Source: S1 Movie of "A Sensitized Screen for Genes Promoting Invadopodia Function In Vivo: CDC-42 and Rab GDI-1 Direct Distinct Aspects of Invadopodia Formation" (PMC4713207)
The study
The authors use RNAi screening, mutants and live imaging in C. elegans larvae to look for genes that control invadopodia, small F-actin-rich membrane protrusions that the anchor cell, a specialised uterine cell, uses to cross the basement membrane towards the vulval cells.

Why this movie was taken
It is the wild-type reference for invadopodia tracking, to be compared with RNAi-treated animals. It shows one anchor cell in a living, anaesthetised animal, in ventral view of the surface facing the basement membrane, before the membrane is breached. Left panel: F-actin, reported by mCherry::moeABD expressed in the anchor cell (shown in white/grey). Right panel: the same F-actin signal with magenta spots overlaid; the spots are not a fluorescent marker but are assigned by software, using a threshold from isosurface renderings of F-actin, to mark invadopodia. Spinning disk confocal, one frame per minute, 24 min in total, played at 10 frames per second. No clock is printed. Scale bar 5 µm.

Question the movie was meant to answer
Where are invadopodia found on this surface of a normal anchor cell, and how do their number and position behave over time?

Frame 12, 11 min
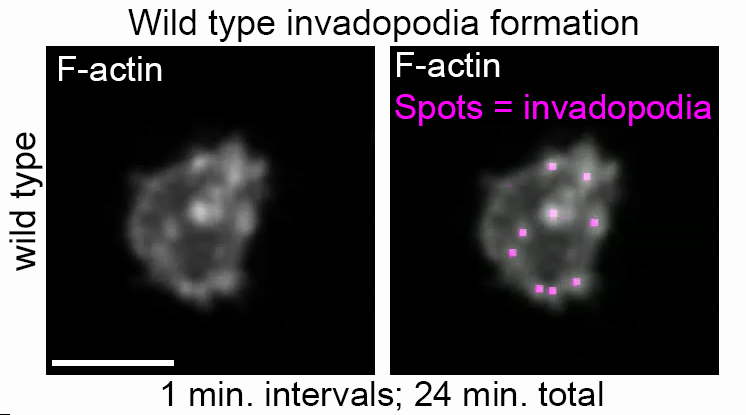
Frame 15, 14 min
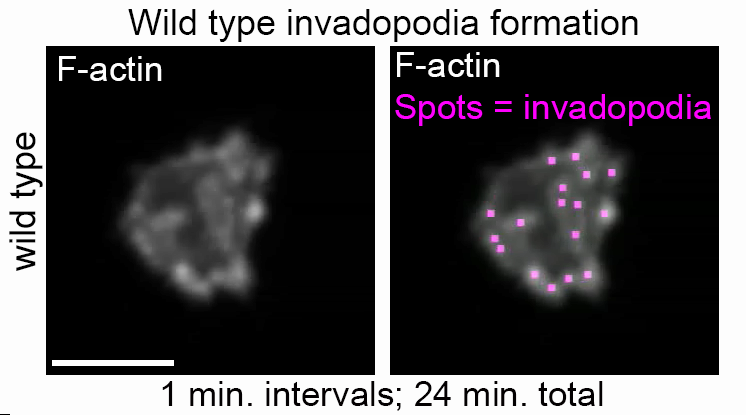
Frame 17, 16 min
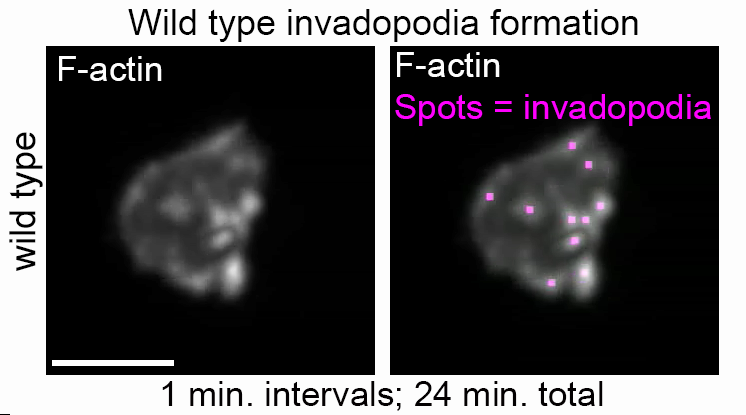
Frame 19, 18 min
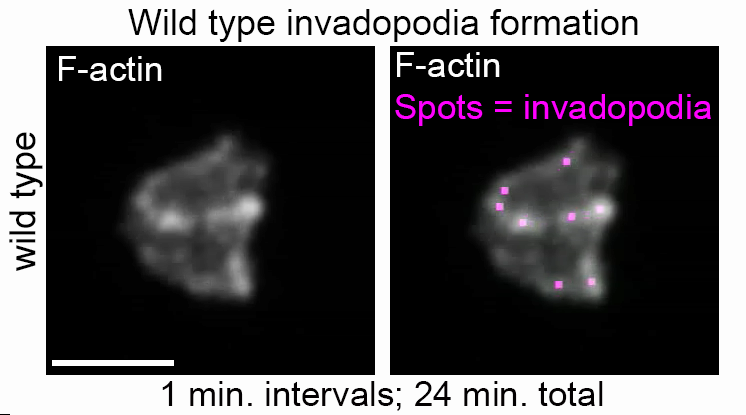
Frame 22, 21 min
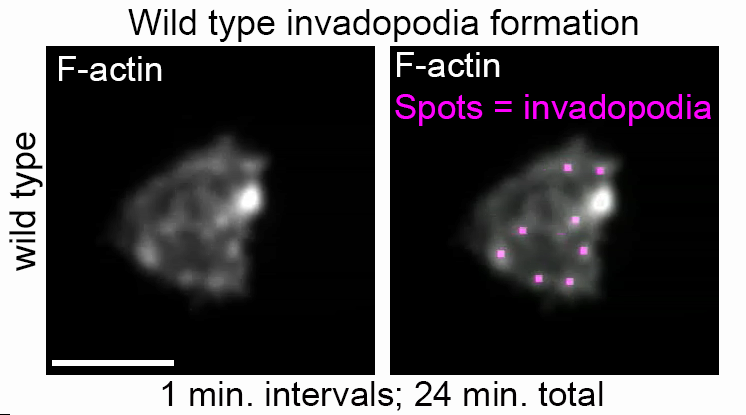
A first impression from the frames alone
A second long-lived interior site whose persistence is not tied to its F-actin level. From 11 min to the end the software scores a spot in this small interior neighbourhood in every frame, within roughly 1 µm. Over that time its F-actin is modest, then intense at 18 min, then weak again from 19 min. The notes treated it as a site that fades, but its spot outlives the burst by at least five minutes. Bright F-actin may therefore be a transient state of a durable site, so lifetimes taken from intensity would be too short. Spots are dense enough at some times that chance re-occupation contributes.

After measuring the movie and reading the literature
Lasting actin spot brightens, dims, never fully disappears
In one normal worm cell, one small actin-rich spot kept its place for about 13 minutes through a brief brightening and dimming, but it always held more actin than its surroundings, so a hidden site that outlasts the actin was not shown.

What cannot be tested comes first. The movie shows only F-actin, and its spots come from an F-actin threshold, so it cannot reveal a site that outlasts its actin. There is one wild-type cell.

Within that cell the observation holds. In 13 of 13 distinct frames (frame 14 repeats 13) a spot lies within 0.64 µm of one interior position, with drift at most 0.16 µm per frame. F-actin there is about 1.45 times the cell median, reaches 2.46 at 18 min, returns to about 1.5 by 20 min and rises again to 1.84 at 23 min. A chain of F-actin peaks followed without the spots spans the whole period in 12 of 16 detection settings. Rim-matched chance gives an interior run this long in 1.75-8% of trials, depending on the link distance. Continuity is moderately, not firmly, supported: ridges cross the site, three peaks compete at frame 21, and it was chosen after looking.

The interpretation splits. Its modest part is supported in this cell: strong actin is a brief state of a longer-lived focus. Six of 8 long tracks outlive their brightest frame by four minutes or more and end at 0.7 of it or less, against 2.75 expected by shuffling (P 0.018). In RNAi cells the count is 0 of 6, so I claim it for this cell only.

Its stronger part, that persistence is not tied to F-actin, is not supported in general. Brighter spots are likelier to survive the next minute in 4 of 4 movies, and spots brighter at birth last longer in 4 of 4, with modest correlations (0.25-0.37). Interior spots alone reach significance in 2 of 4. This site is an exception: equally dim interior spots elsewhere in the cell survive a minute only about 2 times in 7. Still, its dim state is a definite F-actin peak in every frame, in a range where 86% of peaks are scored.

Re-occupation after a spot is lost does not settle it. In wild type it is near chance; RNAi movies show excess at some or all delays, but it decays with delay in only two movies clearly, is flat in cdc-42 and reversed in lin-3, which suggests preferred regions.

The paper plots lifetimes, including a 5+ min class, but no intensity per site. Fluctuating actin in lasting structures is known for podosomes. What is left is a small in vivo example. A second marker, faster imaging and several wild-type animals would be needed.

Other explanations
(a) Several short foci or ridges chained by dense spots, about 22%. For: shape changes (blob, ridge at 17 min, two spots at 20 min, 0.61 µm jump at 23), one-minute sampling, P 0.04-0.08 at looser links, peak chain breaks in 4 of 16 settings, three competing peaks at frame 21. Against: 12 of 16 settings give one chain; P 0.0175 at 0.5 µm. (b) F-actin-independent durable scaffold, about 8%. For: 6 of 8 tracks outlive peaks; dim persistence of this site; recurrence after a track is lost is a little above its late-lag level in main (0.297 vs 0.233) and gdi-1 (0.234 vs 0.116). Against: no frame without an F-actin peak; in main recurrence at 2-7 min is near the rim null (0.21-0.35 vs 0.28; exceeds the null 95% at 1 of 6 lags, marginally); cdc-42 flat (0.306 vs 0.296) and lin-3 reversed (0.363 vs 0.462) with lag, as preferred regions rather than remembered sites would give. (c) Focus, depth or display scaling as a contributor, about 10%: cell median stays 61-73, so not global gain; a projection can include actin above the membrane. (d) Lifetimes too short from intensity: for this site only at strict cut-offs (longest run 13 frames at 1.4x, 4 at 1.6x, 1 at 2.0x), while the paper counted presence. (a), (b) and the main reading are alternatives; (c), (d) can coexist.

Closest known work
Nearest: PMC6858452 (opened): dendritic-cell podosomes undergo concerted oscillations of actin and vinculin, locally periodic for up to 20 min. Same: actin fluctuating in a lasting invasive structure. Different: in vitro, many podosomes, adhesion marker imaged. PMC10202956 (opened): states core-actin intensity of individual podosomes oscillates periodically; here one main burst, no period shown. PMC4713207 (source, opened): long-lived class without intensity course. PMC5099927 (opened): MenaINV increases invadopodium lifetime, no oscillation text found. PMC7815685 (opened): anchor cell review, no site recurrence found; it cites oscillatory UNC-40 clustering (PMC4151141, could not be opened). Left as new: a per-site F-actin time course in one anchor cell in vivo.

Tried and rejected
1 µm linking: not discriminating (rim-null P 0.23). Time-shuffled frames: longest-track P 0 at 0.5 µm, 0.04 at 0.75, 0.39 at 1.0. Recurrence against the rim null was my argument against a remembered site and is weaker than I first wrote: excess at 1 of 6 lags in main, 3 of 6 in cdc-42, 6 of 6 in lin-3, 2 of 6 in gdi-1; comparison with late lags is mixed, so recurrence neither proves nor excludes sites. Lifetime against peak (rho 0.68) is inflated by track length; survival and first-frame brightness are the fairer tests. Lifetime against mean brightness is weak in uncensored gdi-1 tracks (0.19, p 0.13), and survival against brightness is not significant in interior spots of cdc-42 (p 0.14) or gdi-1 (p 0.13). Drift, global gain and the repeated frame do not make the track. Bright foci can lack a visible spot (frames 17, 21-23, 25 at 3.3-4.1x; gdi-1 frame 17), so no spot is not no F-actin, and track ends are uncertain. First area mask wrong, replaced; a check returned nothing and was rerun.

